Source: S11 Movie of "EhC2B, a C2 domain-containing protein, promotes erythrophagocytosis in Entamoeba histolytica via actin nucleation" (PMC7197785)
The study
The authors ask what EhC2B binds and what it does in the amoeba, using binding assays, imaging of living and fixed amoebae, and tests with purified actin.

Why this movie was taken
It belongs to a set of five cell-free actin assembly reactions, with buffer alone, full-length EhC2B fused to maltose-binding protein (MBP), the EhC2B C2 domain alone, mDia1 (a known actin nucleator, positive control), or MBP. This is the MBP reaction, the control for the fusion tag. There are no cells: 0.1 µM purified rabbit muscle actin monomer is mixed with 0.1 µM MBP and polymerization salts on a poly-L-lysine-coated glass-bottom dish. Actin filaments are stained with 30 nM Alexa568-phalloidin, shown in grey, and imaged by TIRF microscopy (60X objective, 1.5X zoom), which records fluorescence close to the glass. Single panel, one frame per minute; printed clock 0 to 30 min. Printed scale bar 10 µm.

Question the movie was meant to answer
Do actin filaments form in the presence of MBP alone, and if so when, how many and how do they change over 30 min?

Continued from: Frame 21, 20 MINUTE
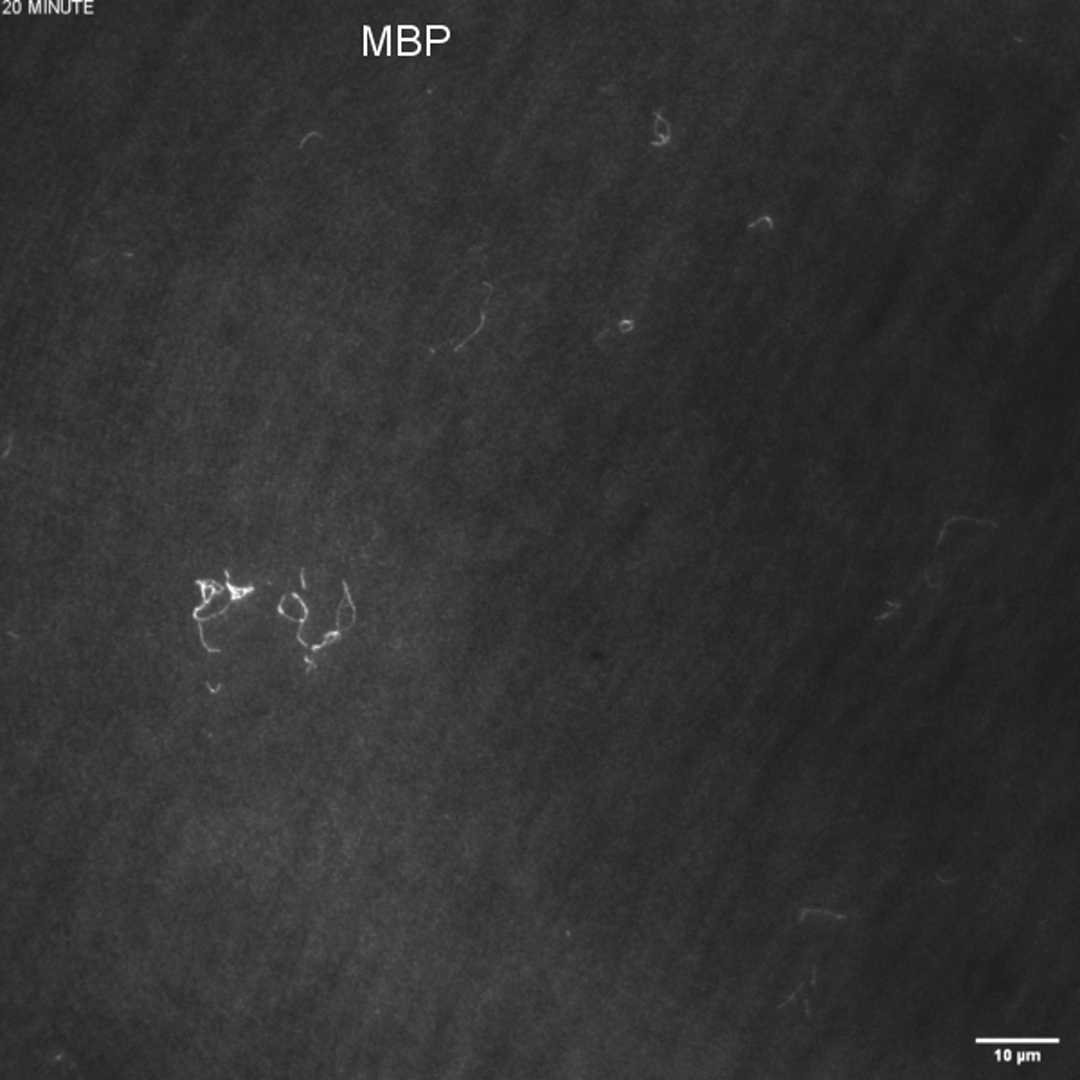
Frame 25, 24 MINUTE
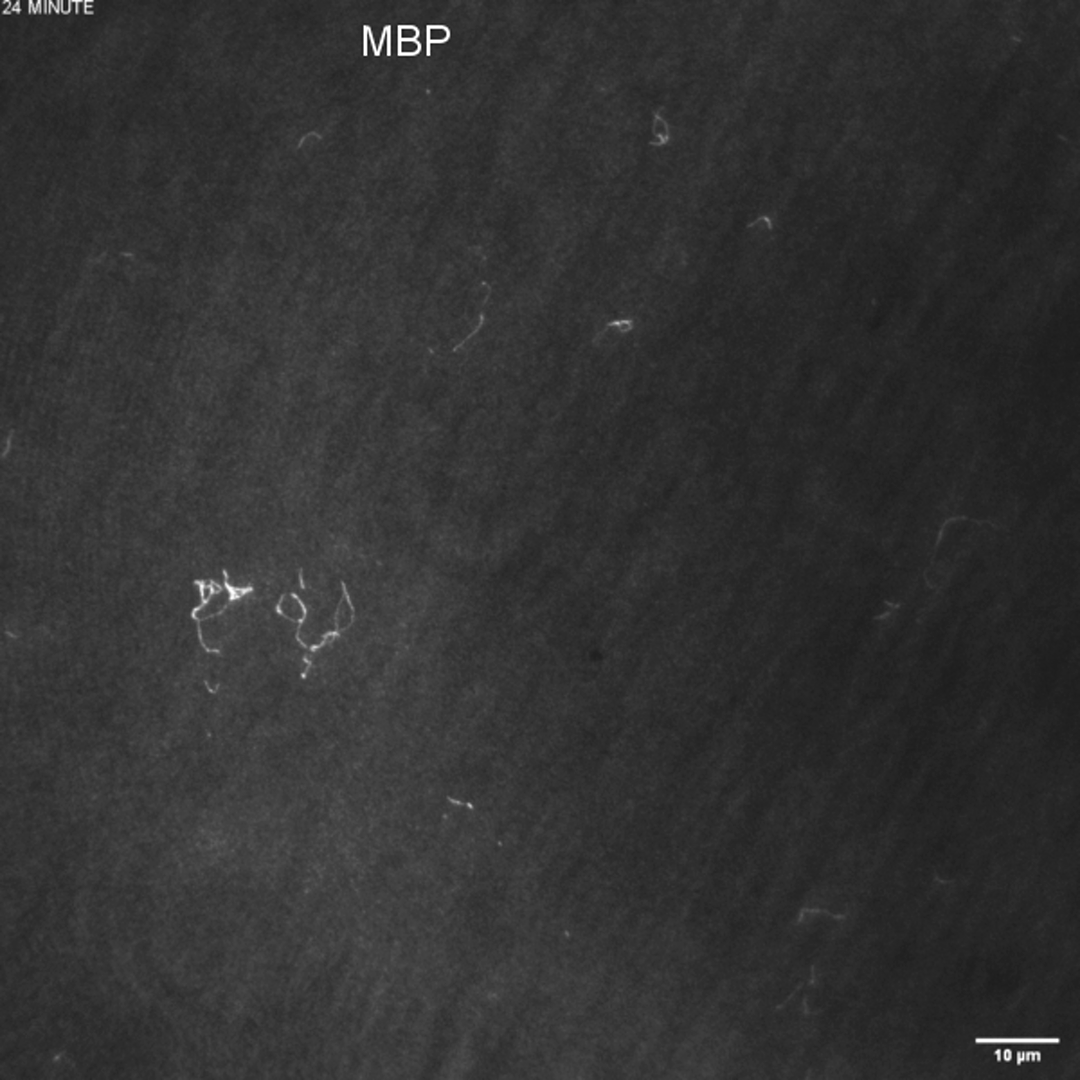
Actin is still reaching the glass as preformed polymer, at a low rate: one clearly separate filament lands within the field in these four minutes, and another faint one shows at its lower edge by 21 min. The first is about 3 µm long when phalloidin first shows it at 22 min, below and to the right of the loops. It then barely lengthens, though it looks more beaded by 23 min, perhaps because parts of it sit closer to the glass or overlap.

The other gains are on polymer already bound. By 23 min the small 2 µm ring at upper middle acquires a bright extension of 1–2 µm, and at 24 min the tail beneath the paired loops ends in a new bright spot about 1 µm further out. Both steps exceed the roughly 0.2 µm per minute that monomer addition could supply, so a loose end probably settled or a short fragment stuck or annealed there.

The tangle and large loops persist unchanged, with no sign of disassembly or severing, consistent with phalloidin stabilization. After 24 min, MBP has still not produced a wave of new filaments.

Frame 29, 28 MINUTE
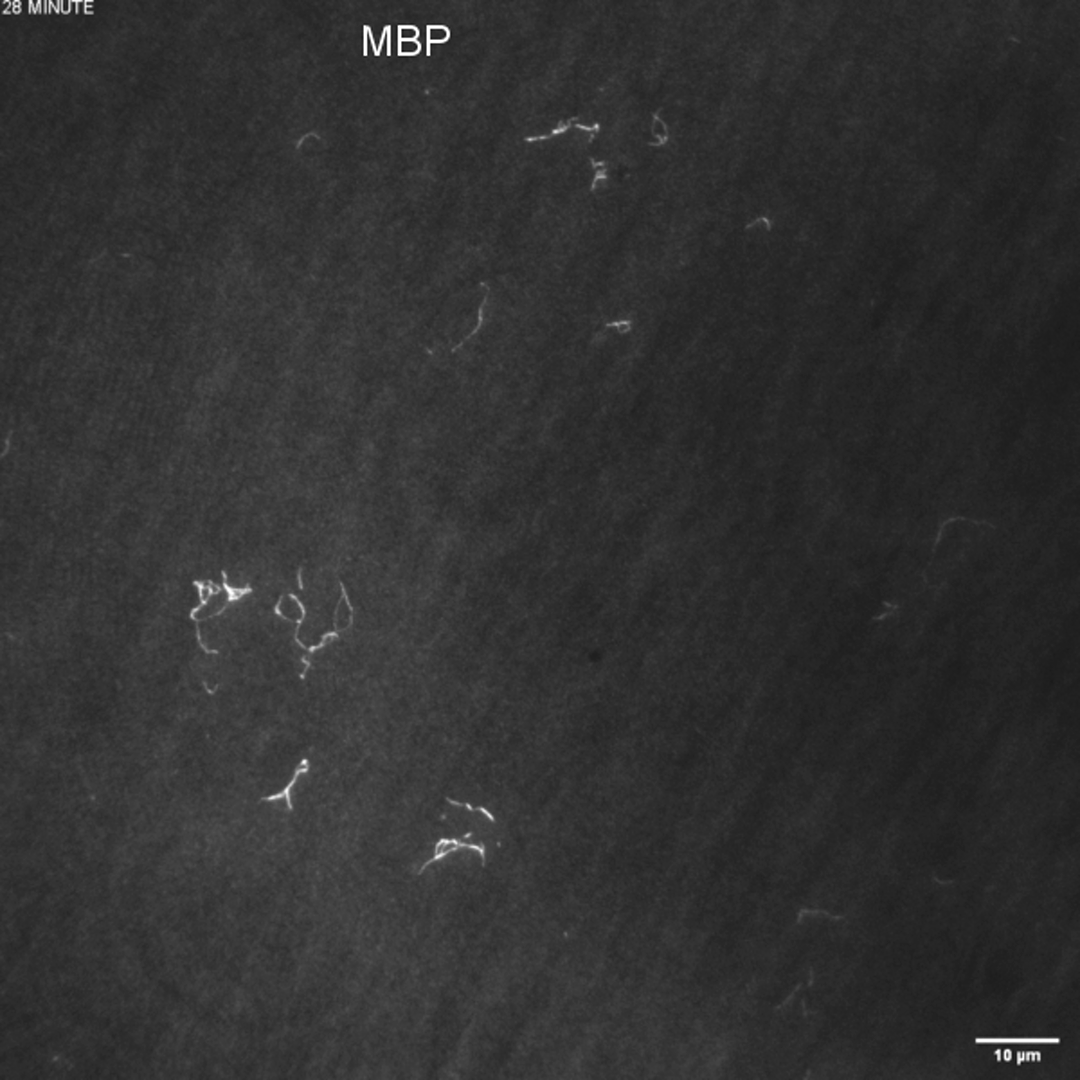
Actin reached the glass in a sudden pulse at 25 min, mostly as large multi-filament assemblies. In that minute phalloidin reveals a bundled cluster about 8 µm across below the 22 min filament, a kinked line about 9 µm long near the upper loop with a compact piece beneath it, and a segment of about 3 µm extending the 22 min filament. Through 27 min almost nothing follows except a short fragment above the lower cluster by 26 min. Then a bright Y about 7 µm long lands complete at 28 min.

Monomer addition cannot produce these jumps. Their brightness and splayed ends suggest overlapping or bundled filaments, perhaps clumped in solution over time, although freshly arrived dye is also less bleached. The Y is probably a bundle splitting, since no Arp2/3 was added.

Capture is therefore more clustered than the steady trickle I described earlier. Older filaments keep their shapes, so this pulse looks like deposition and gives no clear sign of nucleation by MBP.

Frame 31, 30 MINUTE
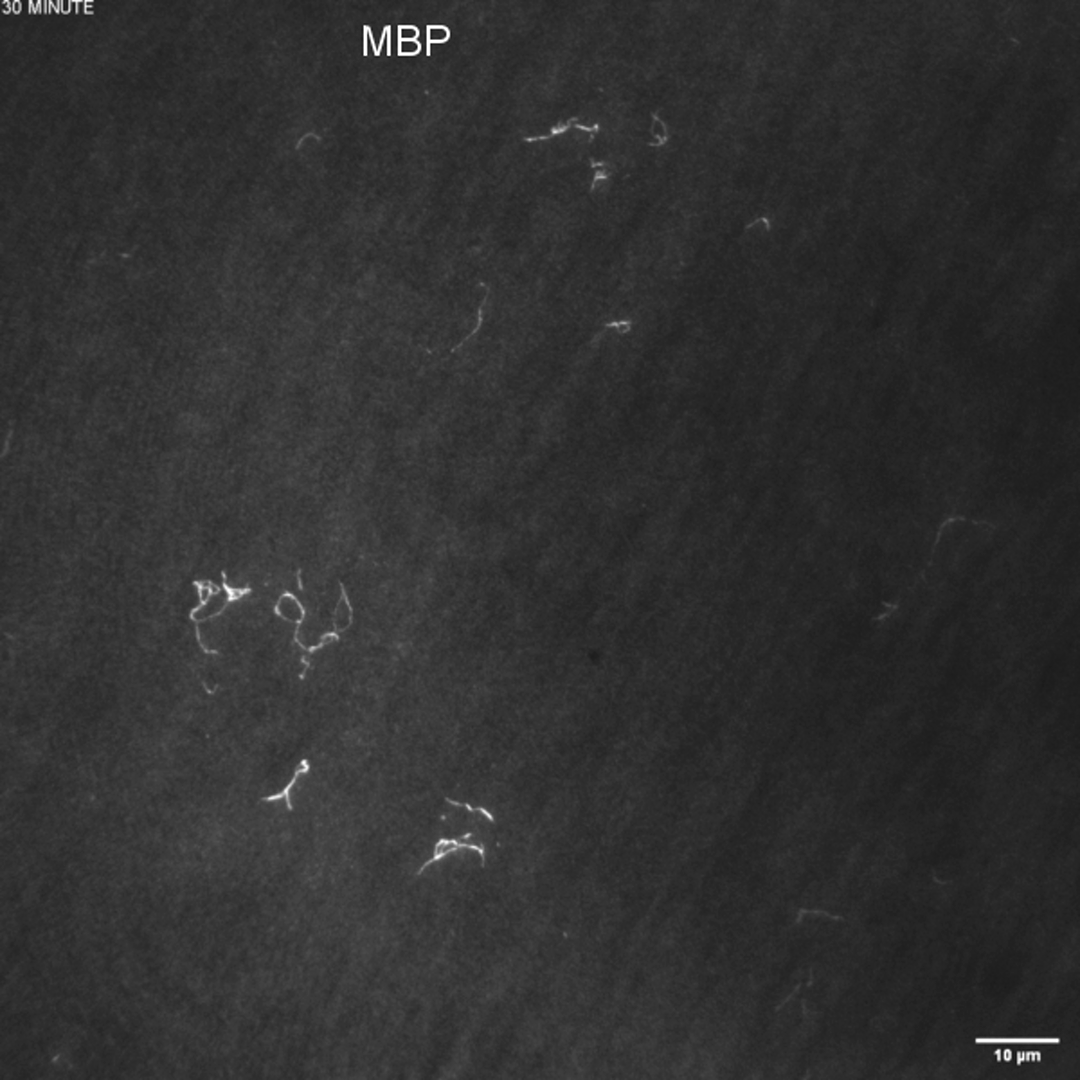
Actin at the glass is essentially static over the last two minutes: no clear new filament lands, and the Y-shaped bundle that arrived at 28 min keeps its arms and length. Even this fresh arrival is therefore held fast within a minute, probably by poly-L-lysine. Monomer addition could give at most about 0.4 µm here, so slow growth at free ends is not excluded. The slight fading of some faint filaments is more likely phalloidin bleaching or focus than disassembly, since their outlines persist.

At 30 min, the MBP reaction has left roughly twenty-five phalloidin-marked structures in the field, several of them bundles or tangles. The first small ones showed at 2 min and the first long filament at 3 min; the rest accumulated intermittently, mostly at full size. Filaments thus do occur with MBP, but without the accelerating, dense assembly expected of a strong nucleator. The buffer reaction of the same set also collects filaments and clumps, in larger number though mostly shorter, so actin needs no MBP to do this. Single fields with different background haze cannot exclude a weak effect of MBP.

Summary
Purified actin must form unstable nuclei before it can elongate. At 0.1 µM, near the known barbed-end critical concentration (about 0.12 µM, PMC4375888), both steps should be slow, although phalloidin may stabilize filaments. With MBP, actin formed no resolvable filaments at the glass through 1 min, and only a filament about 1 µm long and a few spots at 2 min. By 3 min phalloidin marked a loop and a few shorter filaments, and by 5 min a second loop had joined them. Arrivals continued at roughly one per minute, with a tangle at 11 min, then nearly paused from 13 to 17 min. A forked structure appeared by 18 min and a short filament at 22 min. Several bright, bundle-like assemblies arrived at 25 min and a Y-shaped one at 28 min; nothing clearly new followed.

Most structures appeared within one frame at nearly full size, too fast for monomer addition. Polymer from solution therefore probably stuck to poly-L-lysine. Some pieces that first looked separate were later joined when the stretch between them became visible, at 8–9 min in one long bent filament and at 20 min in another, probably as slack parts settled. Bound filaments otherwise kept their shapes without clear growth or disassembly.

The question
Yes, filaments form in the presence of MBP, but they are few. None is visible at 0 or 1 min; the first small marks appear at 2 min, the first long filament at 3 min, and several are present at 5 min. The frames at 16 and 24 min show sparse, uneven accumulation, and 30 min shows roughly twenty-five structures, including bundles or tangles. Once bound they mostly persist, with occasional settling and little measurable lengthening.

The movie answers when, how many and how they change clearly for this one field at the glass. The companion reactions help with whether MBP matters. Buffer alone also gives scattered filaments and clumps, about eighty structures at 30 min, mostly shorter than those with MBP, while mDia1 and the MBP–EhC2B fusion each fill the field with well over a hundred by 5 min. MBP alone therefore does not raise filament number, and the tag by itself does not account for the fusion's dense field. Background haze differs between the movies and hides the shortest filaments here, so replicate fields are needed to exclude a weak effect, including one on filament length.

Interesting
1. Filaments arrive nearly full-sized, so surface counts may report capture more than nucleation. Abrupt arrivals also occur in buffer alone, including pieces about 6–7 µm long at 9 and 10 min, so this is not special to MBP. I am fairly confident about capture, but unsure whether the polymer formed during the reaction or came with the stock. Clearing the actin by ultracentrifugation and gel filtration, then comparing with bulk pyrene-actin assembly, would test this.

2. Several filaments lie in tight loops; one ring is about 2 µm across, although the persistence length of muscle actin is about 9 µm, or 17 µm with phalloidin (PMC11786770). Poly-L-lysine probably holds the bends, but loops could also form in solution or by end annealing. I am moderately confident. Varying the coating density, or tethering sparsely on a passivated surface, would distinguish these.

3. The arrivals at 25 and 28 min are brighter and more bundle-like than most earlier ones. Filaments may clump in solution over time, perhaps through shed polycation, since polylysine bundles actin in other work (PMC3506534); fresher dye could also contribute. Bright clumps also form in buffer alone, so MBP is not required. My confidence is low, from one field. Sampling the solution by electron microscopy over time, with and without MBP or poly-L-lysine, would test it.

